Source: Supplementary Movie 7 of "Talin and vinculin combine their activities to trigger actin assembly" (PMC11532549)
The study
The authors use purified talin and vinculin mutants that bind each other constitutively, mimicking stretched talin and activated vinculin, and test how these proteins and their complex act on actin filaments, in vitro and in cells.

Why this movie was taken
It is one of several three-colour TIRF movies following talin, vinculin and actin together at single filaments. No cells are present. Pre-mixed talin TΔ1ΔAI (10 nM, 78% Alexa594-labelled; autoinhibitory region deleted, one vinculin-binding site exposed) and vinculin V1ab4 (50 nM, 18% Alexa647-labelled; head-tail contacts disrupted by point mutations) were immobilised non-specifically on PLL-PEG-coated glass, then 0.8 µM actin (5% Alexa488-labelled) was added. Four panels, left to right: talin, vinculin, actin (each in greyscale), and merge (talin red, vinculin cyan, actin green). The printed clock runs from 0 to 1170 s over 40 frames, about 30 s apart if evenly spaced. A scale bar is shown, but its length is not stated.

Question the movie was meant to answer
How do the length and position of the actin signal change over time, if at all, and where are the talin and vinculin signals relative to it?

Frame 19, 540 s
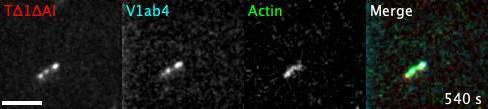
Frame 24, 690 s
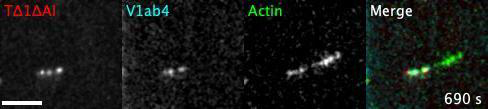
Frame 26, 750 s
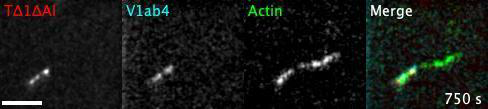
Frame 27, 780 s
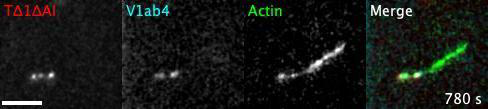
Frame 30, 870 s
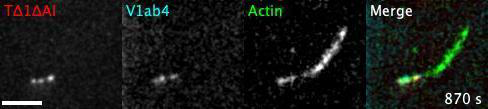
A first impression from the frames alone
A nine-minute growth block ends abruptly while the complex stays on the filament. Frames: actin keeps its short length through 540 s. It is reported just past this end at 570 s and then lengthens steadily, at roughly 0.3 scale bar per minute, until about 1020 s. The talin spot at the release site remains bright throughout. Established: at 0.8 µM actin a free barbed end should elongate. Inference: blocking the end and holding the side are separable activities. The complex may switch from a capping to a side-bound state without leaving, which would let an adhesion keep its actin link while permitting growth.

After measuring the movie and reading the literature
Blocked actin filament regrows while talin stays bound
A short actin filament held by talin and vinculin stays the same length for about seven to eight minutes and then grows steadily from one end while the talin patch remains in place, which the authors already show and explain as a temporary cap letting go.

A filament end that should be growing can be held shut, and this movie shows one filament being held and then let go. Between capture of a mobile talin-vinculin spot at 90 s and about 540 s, the short decorated actin segment keeps its length, 22-31 px with no trend. New actin then appears beyond the spot, faint at 570-600 s and clear by 630 s, and lengthens at 12-13 px/min, about 0.3 scale bar per minute. My fit puts onset at 518-530 s; the authors' arrowhead is at about 600 s. The block is thus seven to eight and a half minutes from capture; nine minutes counts from the start of the movie. The late plateau is a crop effect.

The tests that would settle the mechanism cannot be run here: single-molecule traces, a polarity marker and matched actin-only lags. What is seen is that talin at the release site does not step down when growth begins, although the far talin spot dims by about 40%. Marks on the new actin keep a fixed distance from the talin spot while the far tip advances, so subunits add at the tip. If the figure's 10 um label applies, the rate is about 8-10 subunits per second. That suits a barbed end better than a pointed one, but is above the paper's own rates, so the scale is uncertain.

The interpretation is partly supported. End block and side holding are separable at the level of the patch, in 2 of 4 three-colour filaments: this one and Movie 5, where a small patch waits from 360 to 780 s and then grows with talin kept. Movie 6 is capped without release and Movie 4 grows after a short delay. That one complex switches state without leaving is untested: spots hold several molecules.

Vinculin at the release site halves after growth starts. It follows onset by minutes, and vinculin declines without being locked to release in the other three movies. Bleaching or exchange is enough.

The paper already reports the finding. Figure 4D plots this filament with capture and release arrowheads and polarity, and the text calls the capping transient and cites this movie. The Discussion, model figure and reviewer reply say the complex stays on the filament side after release. Displaced formin also stays on filament sides (PMC4660045). The Supplementary Information PDF was not opened. The observation is sound, and its explanation is the authors' own.

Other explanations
(1) A subset of molecules leaves the end while others in the same patch hold the side: not separable from a cap-to-side switch of one complex; only 18% of vinculin is labelled. This is a variant of the best explanation. (2) End-to-end joining of, or nucleation beside, a separate filament: about 10%. For: apparent gap at 600-660 s. Against: length starts near zero and grows steadily, and later frames show dim continuous actin that keeps its place relative to the segment. No direct test. (3) Pointed-end growth: about 3%; rate too high if the inferred scale is right. (4) Formin-like insertion at the complex: <3%; marks do not move away from the spot. (5) Filament already growing outside the evanescent field: about 5%; extrapolated onset length is zero at 518-530 s. (6) Vinculin loss triggers release: not supported. The fall follows onset. In Movie 4 vinculin drops ~40% only near 750 s, long after growth began; in Movie 5 it declines gradually; in Movie 6 it falls about 22% with no release. Bleaching, exchange or tilt fit equally well.

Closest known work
PMC11532549 (source, opened): same filament, same explanation; nothing of the finding is left as new except an unproven vinculin decline. PMC4660045 (opened at passages), the nearest other paper: mDia1 displaced from the barbed end by capping protein does not always leave; in 43% of 63 it slid along the filament and some returned. Same: an end-binding protein persists on the side after losing the end. Differs: formin, single molecules, displaced by a competitor, growth stays capped. PMC4375888 (opened at passages): barbed ends pause only occasionally, pointed ends mostly pause; bears on the rivals. PMC3635976 (abstract only): simulations of vinculin binding filament sides and ends. My searches returned no other paper on talin-vinculin uncapping.

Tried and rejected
Talin loss step at onset at the release site: none, though the far-end talin spot dimmed ~40%. Vinculin loss as release trigger: drop comes after onset and is not release-locked in Movies 4-6; the shuffle test assumes independent frames and would also flag bleaching. A vinculin changepoint at the far-end spot at frame 12 coincides with the tracker switching from two to three spots and is treated as a tracking artefact. Insertional growth: stationary marks reject it. Component length failed in frames 23, 30, 33, 37 and 39 because of the dim stretch, so a gap-bridging trace was used; that trace assumes the far signal belongs to the segment. Actin-alone rate from Movie 1 failed. The segment shifts ~10 px left at 750 s, whether stage or filament was not resolved, so extension is measured from the talin spot. Repeated frames: none (frame differences 9.6-12.8).

